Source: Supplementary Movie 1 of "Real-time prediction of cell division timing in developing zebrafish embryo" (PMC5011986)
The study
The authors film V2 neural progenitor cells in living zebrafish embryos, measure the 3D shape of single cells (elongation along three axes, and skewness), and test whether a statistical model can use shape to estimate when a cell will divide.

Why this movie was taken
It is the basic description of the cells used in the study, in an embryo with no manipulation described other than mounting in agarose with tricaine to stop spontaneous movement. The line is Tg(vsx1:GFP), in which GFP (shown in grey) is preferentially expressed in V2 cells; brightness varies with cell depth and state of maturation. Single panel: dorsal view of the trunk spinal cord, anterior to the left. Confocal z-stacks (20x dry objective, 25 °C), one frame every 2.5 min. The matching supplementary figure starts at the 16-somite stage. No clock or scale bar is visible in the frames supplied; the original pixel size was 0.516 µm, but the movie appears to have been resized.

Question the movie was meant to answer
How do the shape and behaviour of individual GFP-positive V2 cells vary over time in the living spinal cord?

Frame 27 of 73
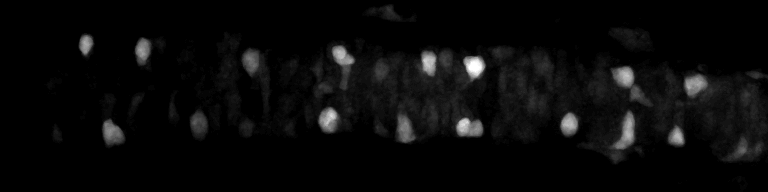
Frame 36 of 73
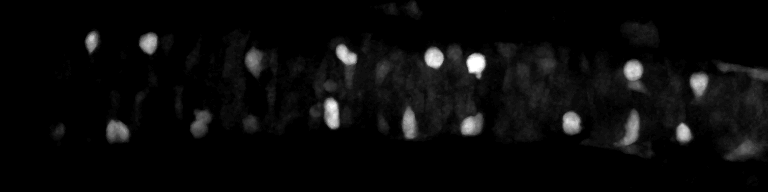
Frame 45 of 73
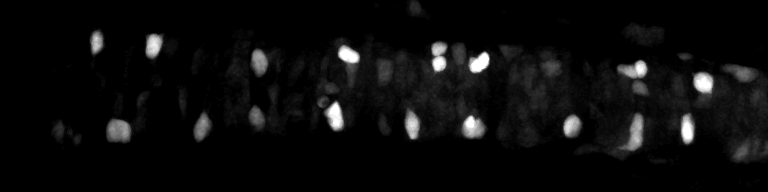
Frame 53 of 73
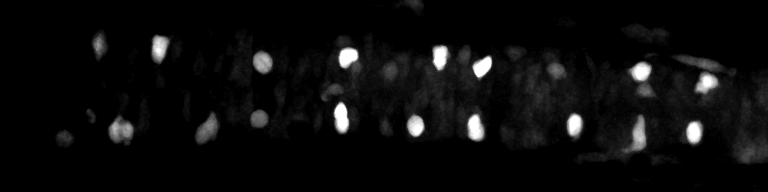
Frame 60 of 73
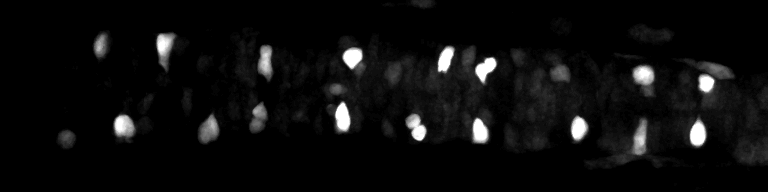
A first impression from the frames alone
A hollow ring-shaped GFP body sits beside a dim midline cell and then stops being separately visible. A small ring with a dark centre is visible from about frame 36-38 next to a dim oval body near the midline. The ring moves toward this body over frames 40-50 and can no longer be resolved by about frames 54-56, while the dim oval body persists to the end. The notes do not explain it. A GFP shell around a dark core could be a dying cell or fragment being engulfed, a phagocyte or progenitor with a large vacuole, or a mitotic or swollen cell whose nucleus excludes GFP. The persistent oval body is also unusual because most bright V2 bodies lie near the lateral margin. Engulfment is only a guess.

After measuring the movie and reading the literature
A small hollow body wanders between spinal progenitors
In one living zebrafish spinal cord, a single hollow, faintly green body about 6 µm across appears beside a recently divided nerve-progenitor pair, overlaps a dim neighbour in the image, is seen apart from it again and fades over about 100 minutes; it may be a dying-cell fragment, but no test of cell death was possible.

What cannot be tested comes first: there is one projected GFP channel, one embryo and no other movie. No z-slices, death, membrane or phagocyte marker exist, so what this body is remains inference.

The first reader saw a hollow GFP ring beside a dim midline cell, lost near that cell by frames 54-56. The ring is real; its ending is different.

From frame 34 one small body with a dark centre sits just anterior to a bright, recently divided V2 pair. It is about 5-6 µm across, using the bar in Supplementary Figure 1a. In twelve frames picked by eye its rim is 1.1 to 2.2 times brighter than its centre. Nine of twelve exceed the 99th percentile of 568 equally bright blobs, though only three exceed the highest blob. In between it can look like a crescent or nearly solid. Two automatic detectors recovered it only in pieces, so continuity rests on eye tracking, and identity across frames 36-38 is likely, not certain.

It overlaps the dim oval cell at frames 50-53. A body of the same size then comes away at 54, rests against the bright pair at 55-60, is ring-like again at 61-64 and fades to a scrap by 72-73. The oval had been there since at least frame 19. Swallowing by the oval is therefore contradicted in projection, in this one case. The oval doubles in brightness afterwards. One of three reference cells also brightens and two do not, so transfer of some GFP is neither shown nor excluded.

Inference: small size, lack of division and final fading while bright cells brighten fit a dying-cell fragment with a GFP-free core, free or carried, at about even odds. Against this, its signal first rises, its outline varies, no dying parent was seen, and fading could be sinking. A phagocyte with a vacuole is the main rival; a second small GFP body moves at the far left at frames 42-56 and is ring-like once. Origin from the bright pair is hinted at by a bite at frame 32, but that may be the gap between daughters and such outlines are not exceptional.

The source text that I read and the supplement do not mention the body, though Supplementary Figure 1a prints it unlabelled at 90 minutes. Figures 2-7 were not opened. The nearest opened paper shows microglia clearing killed neurons in older zebrafish cord; early epithelia also push corpses about. This is at most one unmarked example of a familiar kind.

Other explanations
(1) Motile phagocyte (early macrophage or crest-like cell) with a GFP shell around a vacuole, about 22%. For: fast steps at 36-38; shape changes of this body and the second one. Against: 5-6 µm is small for a whole cell, no processes seen; motion could be passive.
(2) Living piece shed by the recently divided V2 pair, about 10%. For: the ring appears next to the frame-32 notch. Against: it starts dim (26-40 against 150-250), the pair's mean intensity does not fall (151, 150, 157, 161, 157 at frames 30-34), and the notch may be the gap between daughters.
(3) Live cell with GFP-free nucleus, or mitotic cell, about 7%. Against: other V2 cells look solid, and this body neither divides nor keeps its size.
(4) Projection of thin processes or compression artefact, about 8%. For: ring form is intermittent. Against: 9 of 12 picked frames exceed the 99th percentile of 568 blobs, at changing positions, unsaturated (max 88).
(5) Engulfment by the dim oval body (first reader's guess), about 3%: a like-sized body is seen apart from it for 20 frames afterwards. The oval's brightening after contact is the one measurement in its favour.

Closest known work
Nearest opened: PMC4553390: microglia in 3-day zebrafish spinal cord engulf laser-killed neurons with cup-like phagosomes; average speed 1.5 µm/min. Same: dying material cleared in live zebrafish cord. Differs: older, induced death, labelled phagocytes.
PMC13522565 (opened): epithelial cells of the early zebrafish embryo engulf apoptotic targets and push them about with epithelial arms. Same: small bodies moved between embryonic cells. Differs: surface epithelium at about 6-7 hpf.
PMC5356445 (opened): vsx1:GFP progenitors live-imaged; the passages returned report divisions into two neurons and no dying cells.
PMC10820749 (not opened; abstract): retinal Müller glia pass dying cells to microglia.
Lead from memory, not found by search: neural crest cells phagocytosing debris in the zebrafish nervous system.
Left as new: only one unmarked example of a hollow GFP body beside V2 cells at about the 19-21 somite stage.

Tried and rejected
Merging with the oval body: rejected in projection, a like-sized body re-emerges. GFP transfer to the oval: undecided, as 1 of 3 reference cells brightened and 2 stayed flat. Notch of the pair as a unique event: not exceptional. Whole-movie ring detectors: many false hits or fragments, so no claim about rarity. Automatic oval centroids at frames 35, 37, 39, 40 and 46 jumped to other objects and were ignored. The notched far-left V2 cell was viewed; no ring emerges from it.

